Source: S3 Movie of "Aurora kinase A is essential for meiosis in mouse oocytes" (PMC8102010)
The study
The authors delete Aurka specifically in growing mouse oocytes (Aurka fl/fl Gdf9-Cre, "KO"; Aurka fl/fl littermates are "WT") and test what this kinase does in meiosis I.

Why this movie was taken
To test the part played by the spindle assembly checkpoint, oocytes were filmed without or with 1 µM reversine ("Rev"), which inhibits MPS1, a kinase needed to start checkpoint signalling. Four oocytes side by side: WT, KO, WT Rev, KO Rev. Top row: fluorescence, with securin-EGFP grey (its destruction is a read-out of APC/C activity), H2B-mCherry magenta (chromosomes) and SiR-tubulin green (microtubules). Bottom row: the same oocytes, apparently in transmitted light (not described in the paper). Live light-sheet imaging, 31 sections 2 µm apart; the matching figure shows maximum-intensity projections. One frame every 10 min; printed clock is h:min relative to nuclear envelope breakdown, -00:10 to 12:30. Scale bar 10 µm.

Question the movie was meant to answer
How do chromosomes, spindle, securin signal and cell shape behave over time in WT and KO oocytes, and does reversine change this?

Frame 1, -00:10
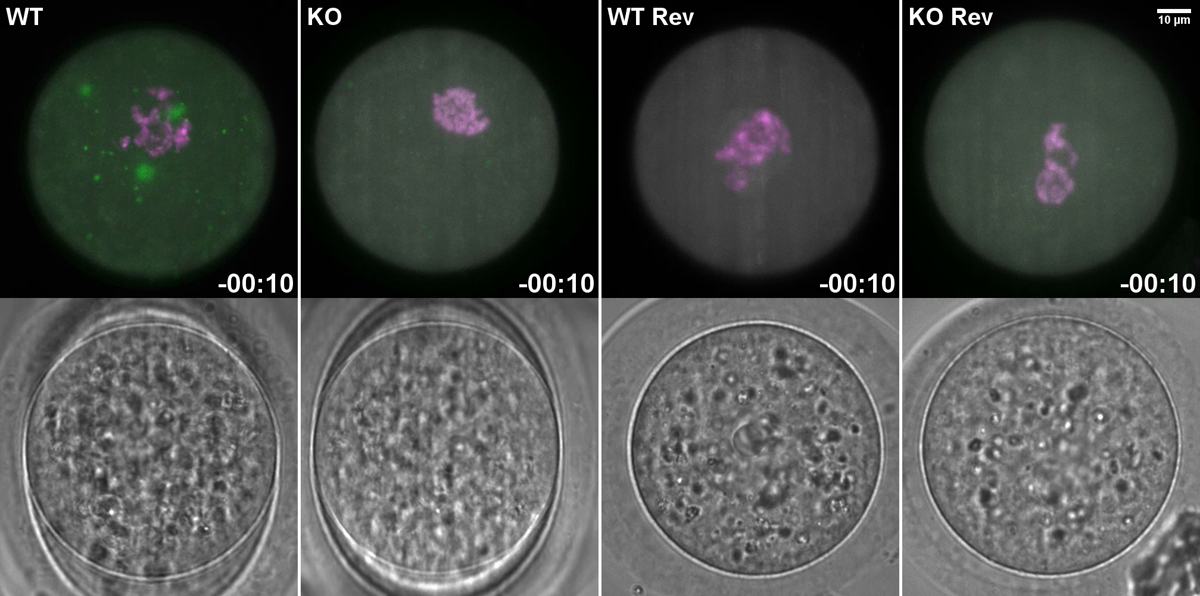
These are four fully grown mouse oocytes leaving prophase I arrest, 10 minutes before their scored nuclear envelope breakdown. Each holds 20 bivalents, homologous pairs joined by chiasmata. Mouse oocytes lack centrioles, so they normally build the spindle from acentriolar microtubule-organizing centres (MTOCs) and from microtubules nucleated around chromosomes. AURKA is known to help MTOCs fragment and recruit microtubules. Kinetochores not properly attached sustain checkpoint signalling through MPS1, which restrains the APC/C. Once released, the APC/C destroys securin and cyclin B1, freeing separase to cut cohesin on chromosome arms, and the oocyte divides asymmetrically, extruding a polar body. Reversine tests whether any arrest or delay in the KO depends on that checkpoint.

For now, no oocyte has a spindle. The H2B-labelled chromatin is condensed but still gathered within a nucleus-sized region, off-centre in the KO, and a rounded outline, probably the nucleus or nucleolus, is visible in the WT Rev oocyte. Securin-EGFP is diffuse throughout the cytoplasm, the undegraded starting level. The WT has large tubulin foci beside its chromatin and smaller cytoplasmic ones, probably MTOCs; the others show few or none. Because WT Rev lacks them too, and tubulin signal differs between oocytes, this cannot yet be attributed to AURKA loss. All four cells are round, with no polar body.

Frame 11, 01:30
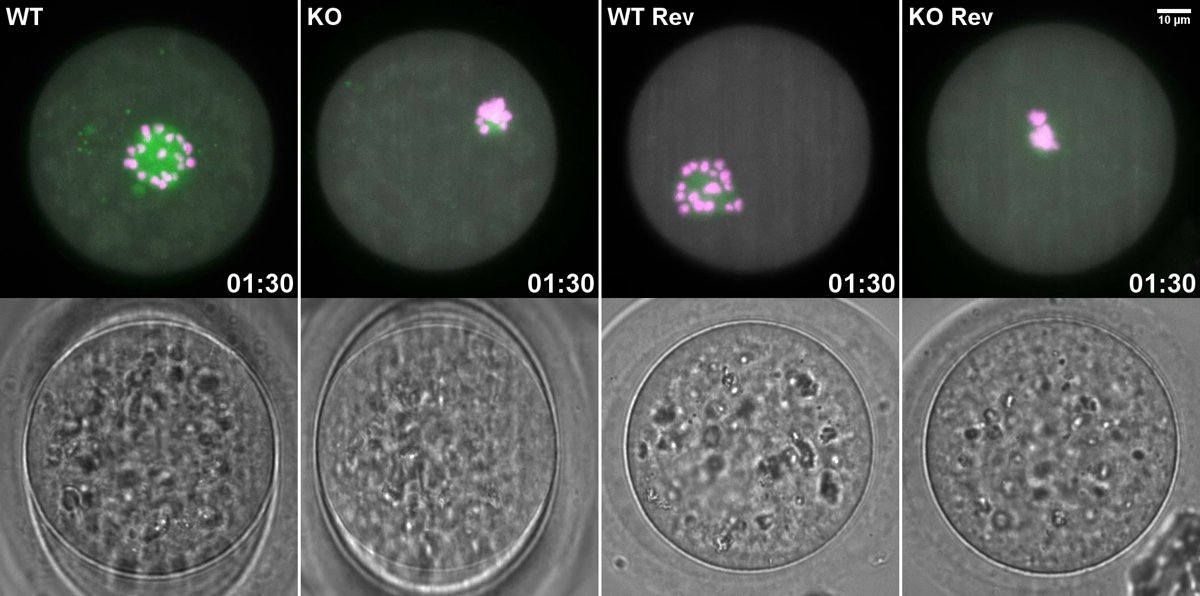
After envelope breakdown, both AURKA-containing oocytes build a microtubule mass that spreads their bivalents apart, while both knockouts keep theirs clumped. In the WT, SiR-tubulin appears among the chromosomes by 00:10 and grows into a ball by 00:40, and by 01:30 condensed bivalents ring it. The large cytoplasmic foci dwindle meanwhile, probably as MTOCs fragment or join the spindle. WT Rev is slower: its chromosomes first compact, with tubulin only beside them at 00:40, but microtubules then surround and penetrate the clump, and it opens between 01:10 and 01:30.

The KO has only a small tubulin patch at the clump's edge, and KO Rev almost none. Because WT Rev started without obvious foci yet recovered, loss of AURKA is now a more likely cause, probably through weak MTOC activity and microtubule growth, though these are single cells.

Securin-EGFP shows no clear loss anywhere, so inhibiting MPS1 has not visibly triggered its destruction this early.

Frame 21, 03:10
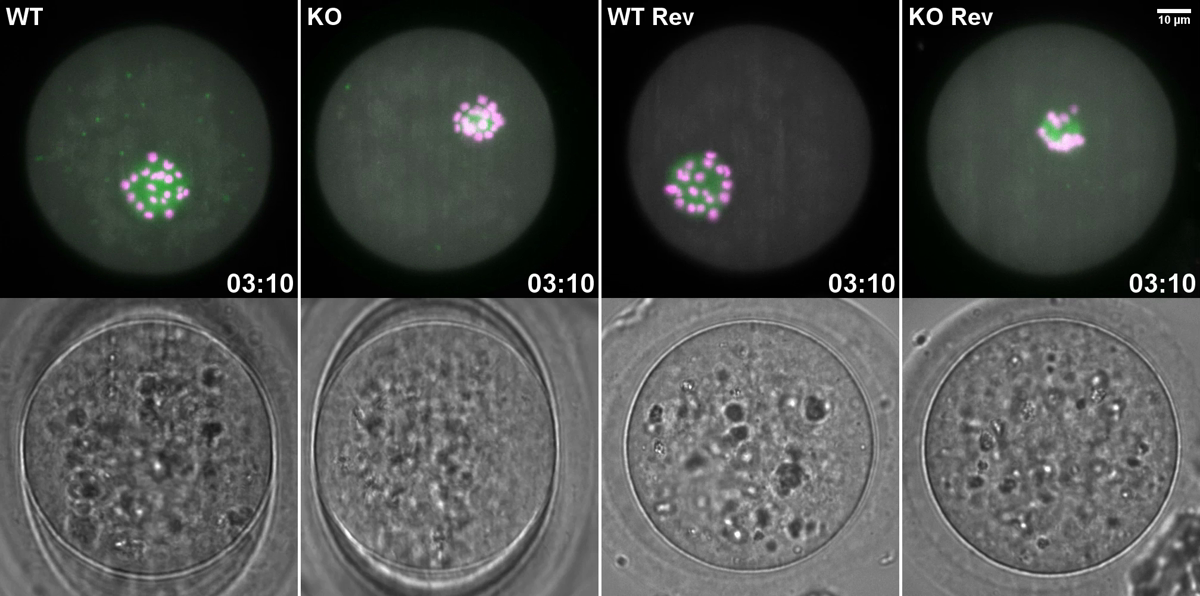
Both knockouts now begin assembling microtubules among their chromosomes, so losing AURKA has delayed and weakened this step rather than blocked it. In the KO, the tubulin patch at the edge of the clump grows until about 02:20, then spreads between the bivalents as they separate by 02:40. KO Rev follows: tubulin appears within its clump by 02:40, and the chromosomes partly open around it by 03:10. Both masses remain smaller and more crowded than those of the AURKA-containing oocytes, which opened by 01:30. Chromatin-driven nucleation, perhaps with another Aurora kinase compensating, could explain this late growth.

In WT and WT Rev, individual bivalents keep shifting around a rounded microtubule ball, with no clear elongated bipolar spindle or metaphase plate yet. WT Rev's tubulin mass has filled in.

WT Rev has already begun losing securin-EGFP: the signal peaks near 01:30, falls from about 02:10 and is down by roughly a quarter at 03:10, while the other three oocytes stay at their peak level. With MPS1 inhibited, the APC/C probably starts working while the bivalents still sit around an unpolarized microtubule ball. KO Rev, under the same drug, shows no such fall yet, and no cell has divided.

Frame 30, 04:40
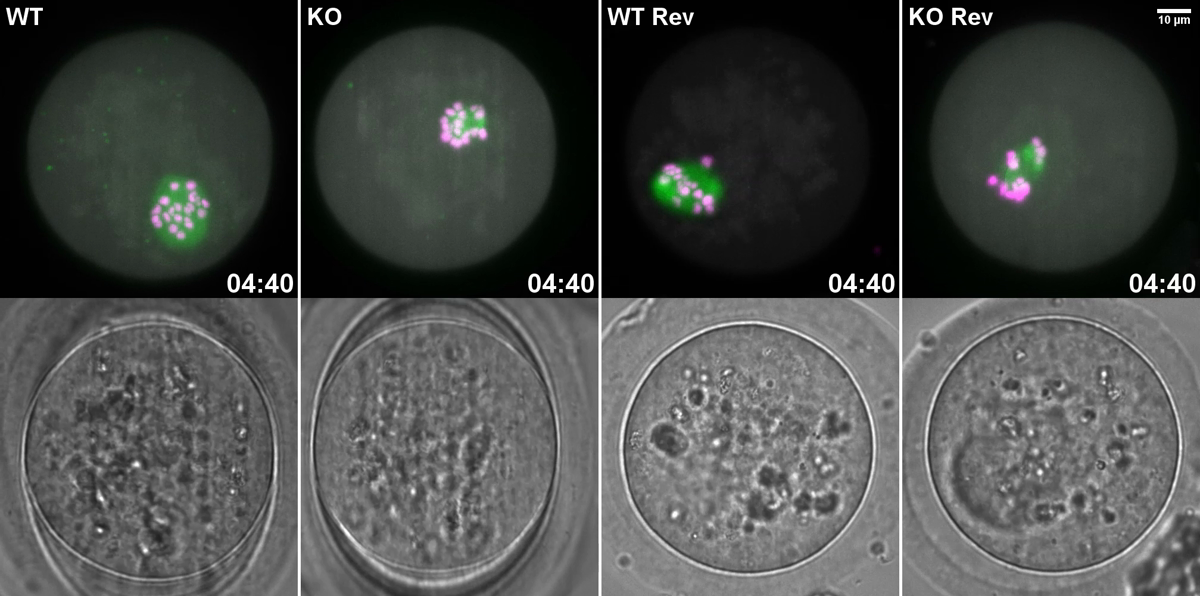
Blocking MPS1 has clearly released the APC/C early in WT Rev: its securin-EGFP keeps falling, to about half its peak by 04:10 and about 40% by 04:30, while the untreated WT and KO stay near their peaks, which argues against bleaching alone. Its microtubule ball meanwhile becomes a denser, elongated spindle, but the bivalents do not form a plate and one lies at the spindle's edge. Without checkpoint restraint, securin destruction apparently need not wait for alignment. No chromosome separation or division is evident yet.

The untreated WT retains securin as its spindle lengthens beyond the chromosomes and moves toward the cortex, probably by actin-driven transport, preparing for asymmetric division.

The KO's microtubules stay small and crowded. In KO Rev the chromosomes break into uneven groups between 04:10 and 04:30, most clumped on one side of a weak microtubule mass, probably reflecting unbalanced forces. Its securin starts to slip from about 04:00 and is down some 15% by 04:30, so MPS1 inhibition is probably beginning to activate the APC/C here too, almost two hours later than in WT Rev. With most securin left, the uneven grouping is unlikely to be anaphase. At 04:40 a rounded outline appears over its chromosomes in transmitted light, possibly the cortex starting to bulge.

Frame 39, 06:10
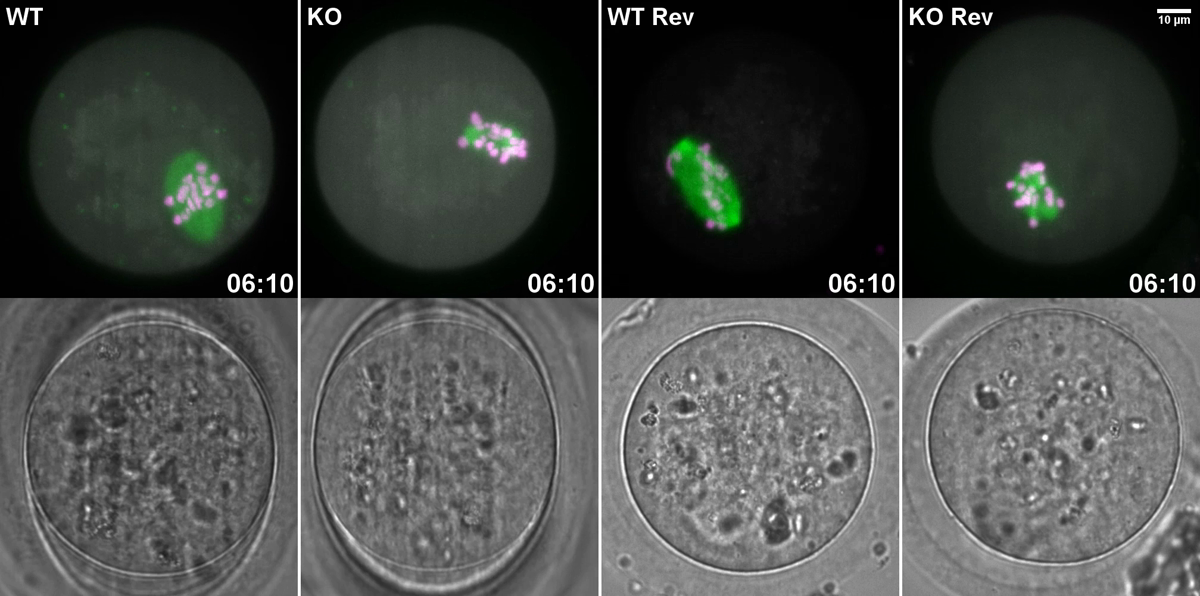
APC/C release in KO Rev is now plain: securin-EGFP drops from about 85% of its peak at 04:30 to under 60% by 06:10, while the untreated KO keeps over 90%. This suggests that checkpoint activity holds securin up in the KO. As securin falls, KO Rev's chromosomes stretch along a short microtubule mass as it reaches the cortex. The rounded outline first seen at 04:40 moves to the cell edge with them, and there the cortex stands out as a bulge at 05:30-05:50. By 06:00-06:10 the bulge has retracted and the chromosomes have regrouped, so this was probably an aborted polar body extrusion, with too weak a spindle to separate homologs or sustain cytokinesis.

WT Rev's securin falls to under 30% by 05:10 and under 20% by 06:10. Its spindle lengthens strongly, but chromosomes remain strung along it, one of them stretched and left near a pole, without two clear sets or a polar body.

The WT, with its checkpoint intact, gathers its bivalents into a band across a barrel-shaped spindle by 05:40, though alignment loosens slightly afterward. Its securin begins to fall only after this, from about 05:50, and is down a little over 10% by 06:10, fitting a checkpoint that starts to yield as attachments are made. The KO's chromosomes only stretch unevenly around a small microtubule mass drifting toward the cortex.

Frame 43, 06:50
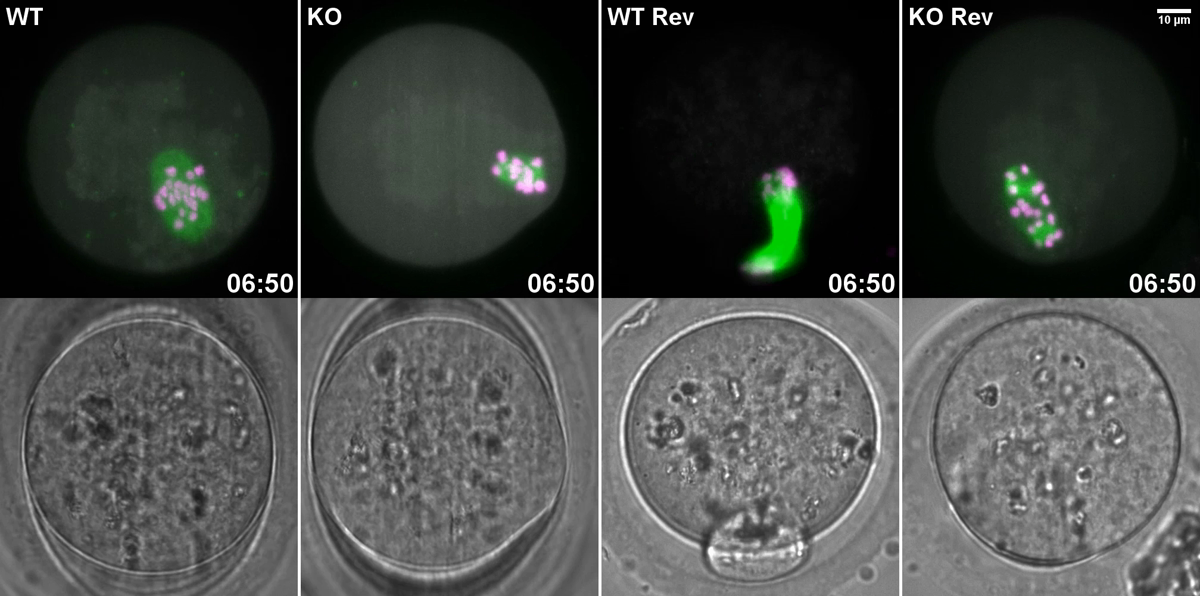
The reversine-treated WT now carries out anaphase I and extrudes a polar body, so its early loss of securin did lead to division. At 06:20 its roughly 17 resolvable bivalents give way to about 30 smaller bodies, as expected when homologs come apart; these form two groups by 06:30 and sit at opposite ends by 06:40, with dense microtubules between them. The cortex over one pole bulges as this happens, and by 06:50 a small polar body holds one chromosome set, the bundled microtubules bending into it. Separase has probably cut arm cohesin, although bypassing alignment leaves segregation accuracy uncertain.

KO Rev, its securin now under half of peak, lengthens its small spindle and strings chromosomes along it, but its chromosomes do not visibly split into more, smaller bodies, and no two clean sets or new bulge appear.

The untreated KO keeps high securin and clumped chromosomes, yet its cortex bulges beside them from 06:30. In normal mouse oocytes the meiosis I cortex protrudes only once anaphase has begun (PMC6168559), so this is not true polar body extrusion. Chromatin-derived Ran-GTP could be reorganizing cortical actin there.

The WT holds its bivalents in a loose band; its securin is clearly falling, to about 70% of peak.

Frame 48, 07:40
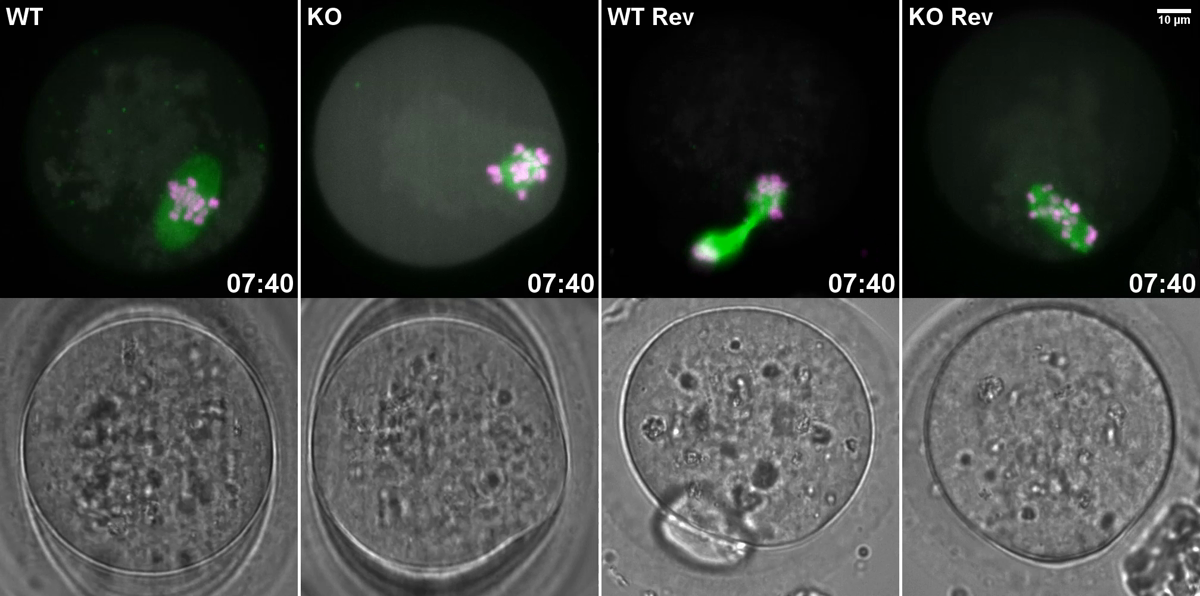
The reversine-treated WT is completing its asymmetric division. Its central spindle straightens by 07:00, then from about 07:30 thins sharply on the oocyte side. The cytokinetic ring is probably squeezing the microtubules into a midbody-like bundle there. One chromosome set stays in the persistent polar body. The set in the oocyte loosens from a compact cluster into separate bodies with microtubules among them by 07:40, probably the start of meiosis II spindle assembly.

In the untreated WT, securin-EGFP falls past half its peak by 07:20 as the bivalents draw into a tighter band across the barrel-shaped spindle. This fits gradual APC/C activation, but there is no anaphase yet.

KO Rev still fails to divide although its securin has fallen to about a third: its chromosomes stay scattered along a spindle nearly as long as the WT's but much narrower, which swings obliquely near the cortex, with only a slight, transient bulge around 07:00-07:30. Lifting the checkpoint therefore has not rescued spindle function so far.

The KO keeps securin high and its cortical bulge, while its chromosomes rearrange around a small microtubule mass without separating.

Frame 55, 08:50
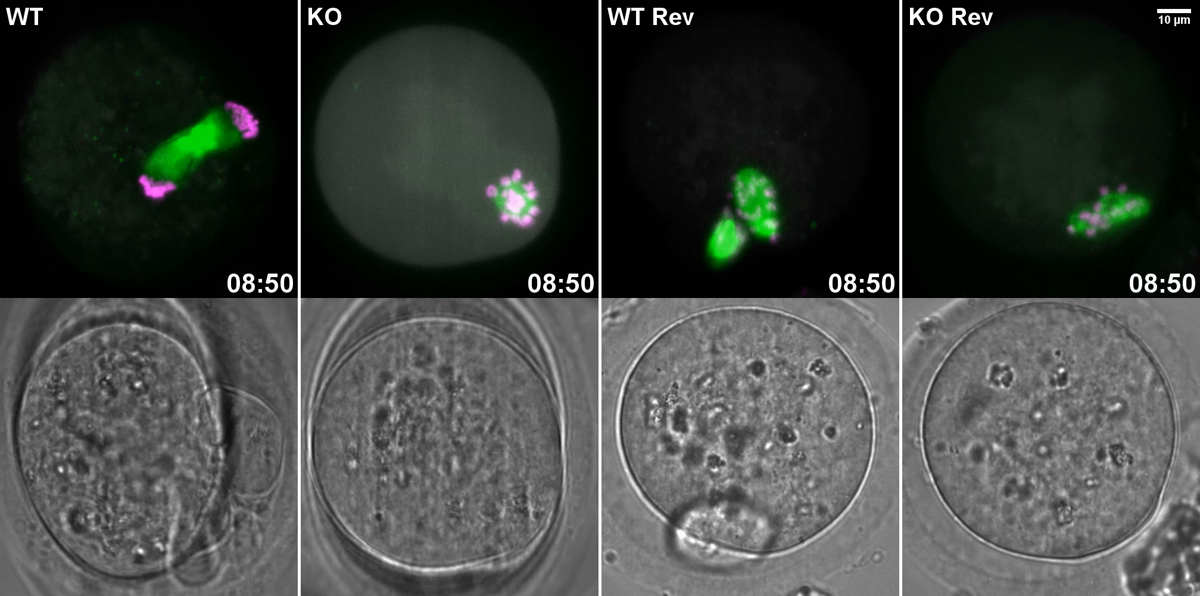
The untreated WT now goes through anaphase I, with its checkpoint intact. Its bivalents, banded at 07:50, split into two sets by 08:00 that reach opposite poles by 08:10, as securin-EGFP fades away. This fits APC/C-released separase cutting arm cohesin, about 100 minutes after WT Rev separated its chromosomes. Each set then compacts while microtubules concentrate between them. The spindle starts along the cortex, curves and swings by 08:50 so that one set enters the newly extruded polar body, probably through cortical actomyosin forces.

WT Rev's oocyte and polar-body microtubules separate, suggesting the midbody link is lost. Chromosomes spread through the oocyte's growing microtubule mass, supporting meiosis II spindle assembly.

The KO keeps securin high. Its chromosomes form a rosette from about 08:00: a tight cluster in the middle, a collar of microtubules around it and other bivalents radiating at the rim. This is probably a spindle without two proper poles, or a small one seen end-on, and the cortical bulge largely subsides.

KO Rev's narrow spindle turns without dividing, some chromosomes sitting at its edge. Its securin is down to about a quarter and the number of visible chromosome bodies still has not risen, so losing securin has not been enough for separation in this cell.

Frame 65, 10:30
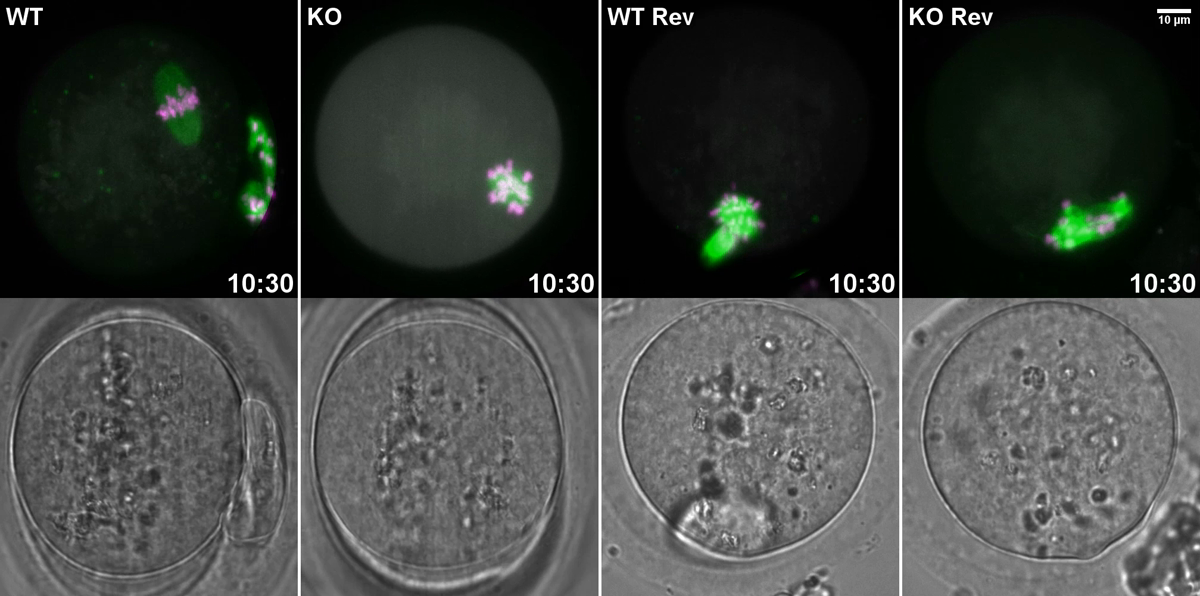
The untreated WT finishes meiosis I and enters meiosis II without returning to interphase. Its central spindle narrows on the oocyte side by 09:10, probably squeezed by the cytokinetic ring, and only a thin microtubule bridge remains at 09:40, gone by 10:00. Both chromosome sets loosen into separate bodies. Those left in the oocyte gather on a new bipolar spindle by 10:00 and form a metaphase-like plate by 10:30, while the polar body's set scatters along a crescent of microtubules. Cyclin B-CDK1 activity probably recovers quickly enough to keep the chromosomes condensed.

WT Rev divided earlier, yet its chromosomes remain scattered through a compact microtubule mass beside the polar body. Continued MPS1 inhibition or earlier segregation errors could prevent alignment.

The KO still holds securin and a crowded rosette as its outline rounds up, consistent with sustained checkpoint arrest. KO Rev's microtubules become denser and its spindle broadens and then lengthens, but its chromosomes stay scattered and no polar body forms, so the spindle defect outlasts checkpoint release.

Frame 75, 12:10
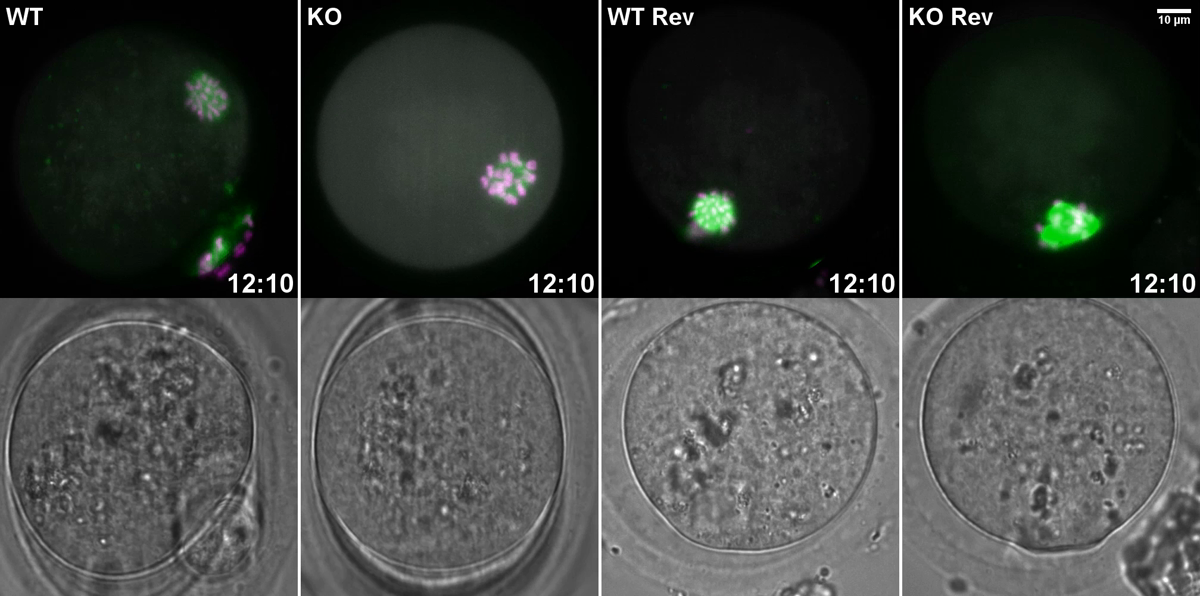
The untreated WT probably remains in metaphase II, the normal arrest that awaits fertilization, rather than losing its plate. Its chromosomes open from a band into an even disc by 11:40, most likely because the oocyte turns and presents the plate face-on: spindle and polar body both shift around the periphery together. Its securin-EGFP has crept back to about 30% of its first peak, fitting an APC/C held in check again during this arrest. The polar body's chromosomes disperse as its microtubules diminish, consistent with a failing spindle there.

WT Rev's spindle shows two chromosome-poor ends with chromosomes crowded across its middle at 11:20-11:40, so it is bipolar at that point. It then becomes a round, chromosome-studded mass from 11:50 while its polar body slips out of view, probably because this oocyte also turns. My earlier reading of failed alignment is therefore less secure.

The KO remains undivided with high securin, still consistent with checkpoint arrest. Its rosette loosens and its central tubulin weakens, so prolonged arrest has not produced a robust bipolar spindle.

KO Rev's spindle lies lengthwise along the cortex until 11:20, then shortens into a dense clump by 11:40. The adjacent cortex flattens and protrudes slightly, but no polar body forms. Its securin, unlike the WT's, does not recover, so it shows no sign of reaching a meiosis II-like state, and checkpoint release has not made up for the weak spindle in this cell.

